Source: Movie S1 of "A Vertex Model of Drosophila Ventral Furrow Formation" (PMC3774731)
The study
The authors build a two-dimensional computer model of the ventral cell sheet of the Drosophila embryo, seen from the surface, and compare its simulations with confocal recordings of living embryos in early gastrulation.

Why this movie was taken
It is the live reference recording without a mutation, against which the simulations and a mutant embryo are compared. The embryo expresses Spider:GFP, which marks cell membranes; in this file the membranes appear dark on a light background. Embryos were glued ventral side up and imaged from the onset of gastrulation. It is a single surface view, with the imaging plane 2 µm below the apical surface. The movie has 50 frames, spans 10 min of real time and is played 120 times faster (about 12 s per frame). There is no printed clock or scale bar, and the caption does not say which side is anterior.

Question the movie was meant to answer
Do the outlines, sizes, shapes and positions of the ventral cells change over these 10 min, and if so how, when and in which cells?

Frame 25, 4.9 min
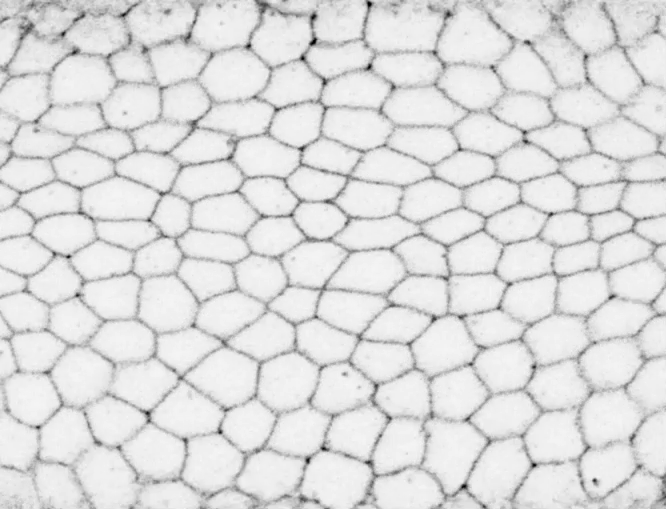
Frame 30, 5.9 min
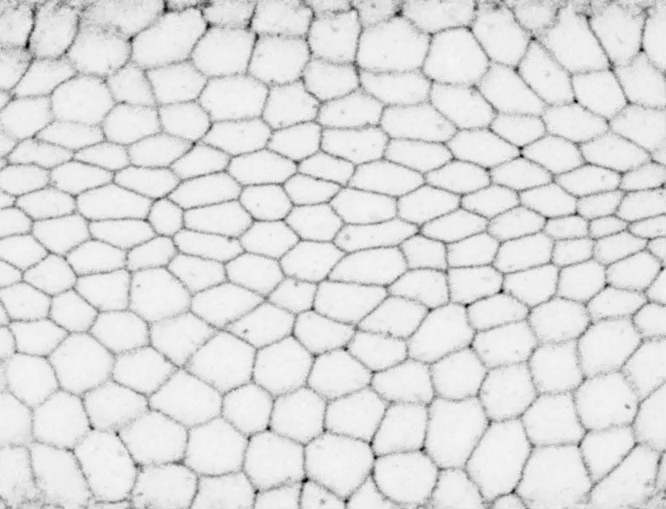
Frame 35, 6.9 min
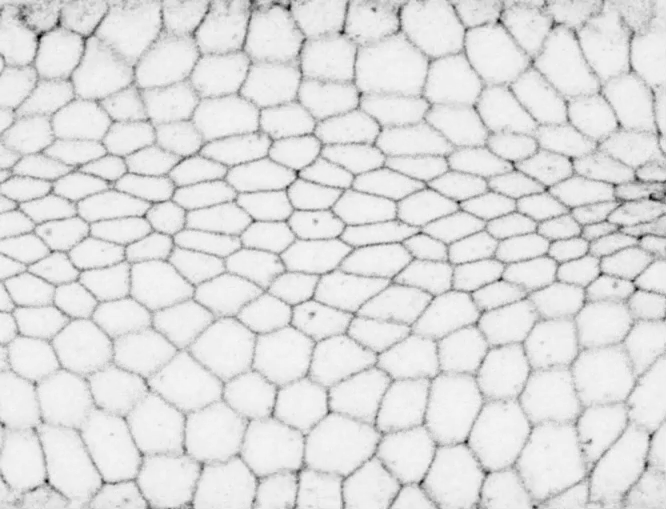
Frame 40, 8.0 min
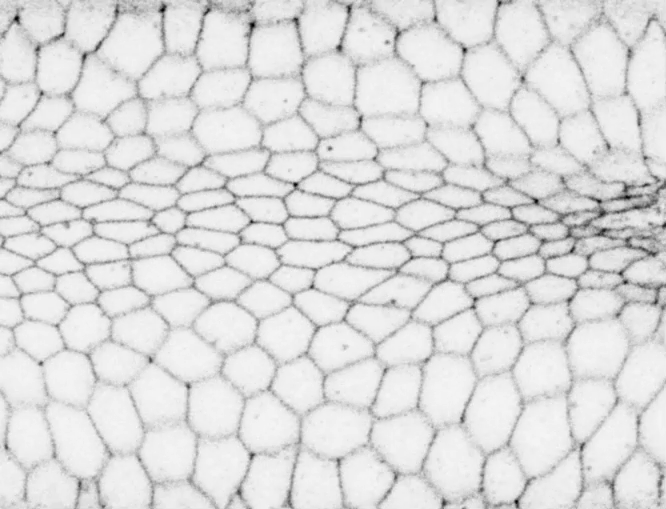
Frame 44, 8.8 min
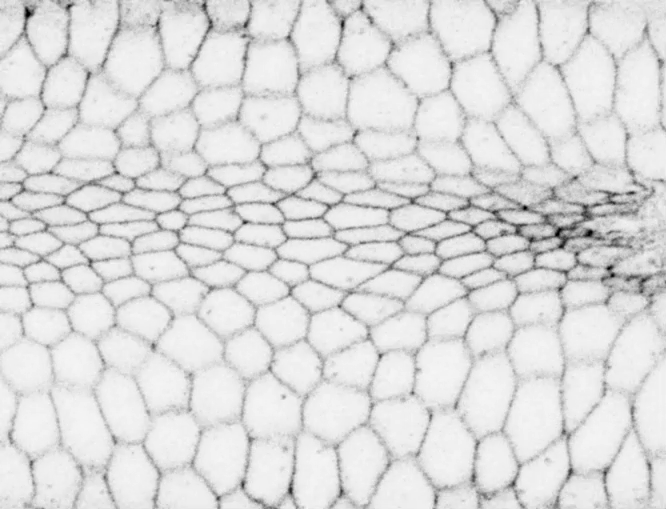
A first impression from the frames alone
Constriction, apical haze, membrane clumping and sinking follow one another along the midline as a travelling front. Seen: cells at one end lead from about 4-5 min and become slivers from 6.5 min. Their apices then turn hazy and clumped, and outlines are lost to a pale gap by 9.6 min, while neighbouring cells farther along enter the same sequence later. Cell area is graded along the axis before the gap appears. Established: the notes cite work in which furrow depth propagates although apical constriction is uniform along the axis [PMC9187723]. Inference: mechanical recruitment, a graded or delayed signal, or embryo curvature could produce the front.

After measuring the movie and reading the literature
One furrow end constricts and sinks earlier
In one fly embryo, cells at one visible end of the future furrow began shrinking a little over a minute before the rest, and a line of membrane haze, probably cells sinking out of the optical plane, later moved in from that end, although the shrinking itself was not shown to travel as a steady wave.

Cells along the ventral midline shrink their outer faces and fold inwards to form mesoderm. The first reader saw this run along the midline as one travelling front. Depth, myosin and a second normal embryo are not available, so sinking and its cause are inferred.

Two things separate. Constriction has a regional offset. In the central band, 9 of 9 tracked right-hand cells shrink earlier than the median of the other 16 at every threshold, by 1.2-1.8 min, beginning at about 2 min. Allowing for choice of dividing point this survives; in a wider band the counts are 9 to 10 of 11 and the earliest threshold weakens to p=0.083. A step describes the first three thresholds better than a line, but a curve is best at the last. On the left I find no right-to-left delay, though 12 cells cannot exclude a fast spread. My first impression that the far left also leads did not survive counting (p 0.24 or more).

Haze, clumping and the pale gap do move. The haze edge goes leftwards at about 63 px/min between frames 36 and 45, unevenly, and the gap follows. All 21 cells that became hazy had already lost half their area; 4 of 25 never became hazy. This is best read as depth. The plane lies 2 um below the surface, and the embryo's curved margins show the same haze where they leave it. At matched size 21 of 23 right cells are darker inside than left and centre medians, so crowding alone is not enough. Lateral outlines beside the gap persist, though top-right ones are less sharp than top-left, so slight tilt may contribute.

Whether early constriction decides where sinking starts is open: the two times correlate, but only at p=0.054 once position is removed. The twi mutant shows partial constriction without haze or gap, one embryo only.

The paper uses the recording for the gradient across the midline. Figure 2C prints stills with the dark right end, and Figure 4A plots three live cells without position; no passage read describes timing along the axis. Furrow-depth propagation is published in PMC9187723, with constriction reported uniform; AP chains and induced spread in snail mutants are known. A moving furrow is therefore ordinary. What is left is a constriction offset of a minute or two in one cropped embryo of unknown orientation.

The deciding experiment is z-stacks of membrane and myosin over the whole furrow in several embryos.

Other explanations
1. Tilt or focus drift alone, about 5 %. Against: lateral outlines beside the gap persist at frame 50, starting areas flat along x, fall to 0.2-0.3 of area mainly across the midline. For: top-right sharpness is lower than top-left, and the direct test of initial AP tilt was too noisy, so a fixed slope could bias when haze appears.
2. Constriction recruited from cell to cell, about 10 %. For: AP constriction chains (PMC8284804) and spread after an indent (PMC5264015) are published; a curve beats a step at t35 and the lag is larger there (1.84 min). Against: at t85-t50 a step fits better, and no right-to-left delay is detected on the left; 12 cells cannot exclude a fast or short-range spread.
3. Earlier start in one AP domain (signal or cell age). May cause the offset; no marker, cannot be told.
4. Buckling with uniform constriction (PMC9187723), about 10 %. Explains a depth contour; does not explain the early offset in this embryo.
5. Blurred packed membranes mimicking haze: probably contributes late on the left; rejected as the sole cause on the right by the per-cell matched-area test.

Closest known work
Nearest: PMC9187723 (opened, passages): furrow depth starts mid-embryo and propagates to both poles while myosin and apical constriction are reported uniform along AP. Same: a depth front along the midline. Left as new: only an early regional constriction offset of 1.2-1.8 min, in one embryo.
PMC8284804 (opened, passages): constriction chains grow mainly along AP; its scheme has the primordium under tension from anterior and posterior ends containing constricted cells. Same: uneven constriction along AP. Differs: chains, no regional offset or sinking front in the passages read.
PMC5264015 (opened, passages): in snail mutants a needle indent triggers myosin and constriction that spread along the mesoderm at 0.29 um/s. Differs: mutant, induced, and about twice the haze-edge speed estimated here.
PMC7054018 (opened, passages): review; no AP timing front in passages read.
PMC8896829, PMC5693868: search results only, not opened.

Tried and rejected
First watershed merged cells, discarded; ridge-based one used. One tracking run failed on a code error. Margin-boundary detection was too noisy to test initial tilt. Haze edge at threshold 25 jumped to the left end, not used for speed. In the wider band a line fits t85 no better than none (AICc 15.5 vs 14.0; step 9.0). "Both visible ends lead the centre", in my first draft, is withdrawn. Matched-area haze was first counted by cell-frames and redone per cell. Cells touching the image edge were excluded, so the extreme right end is undersampled. The twi movie was segmented only coarsely.

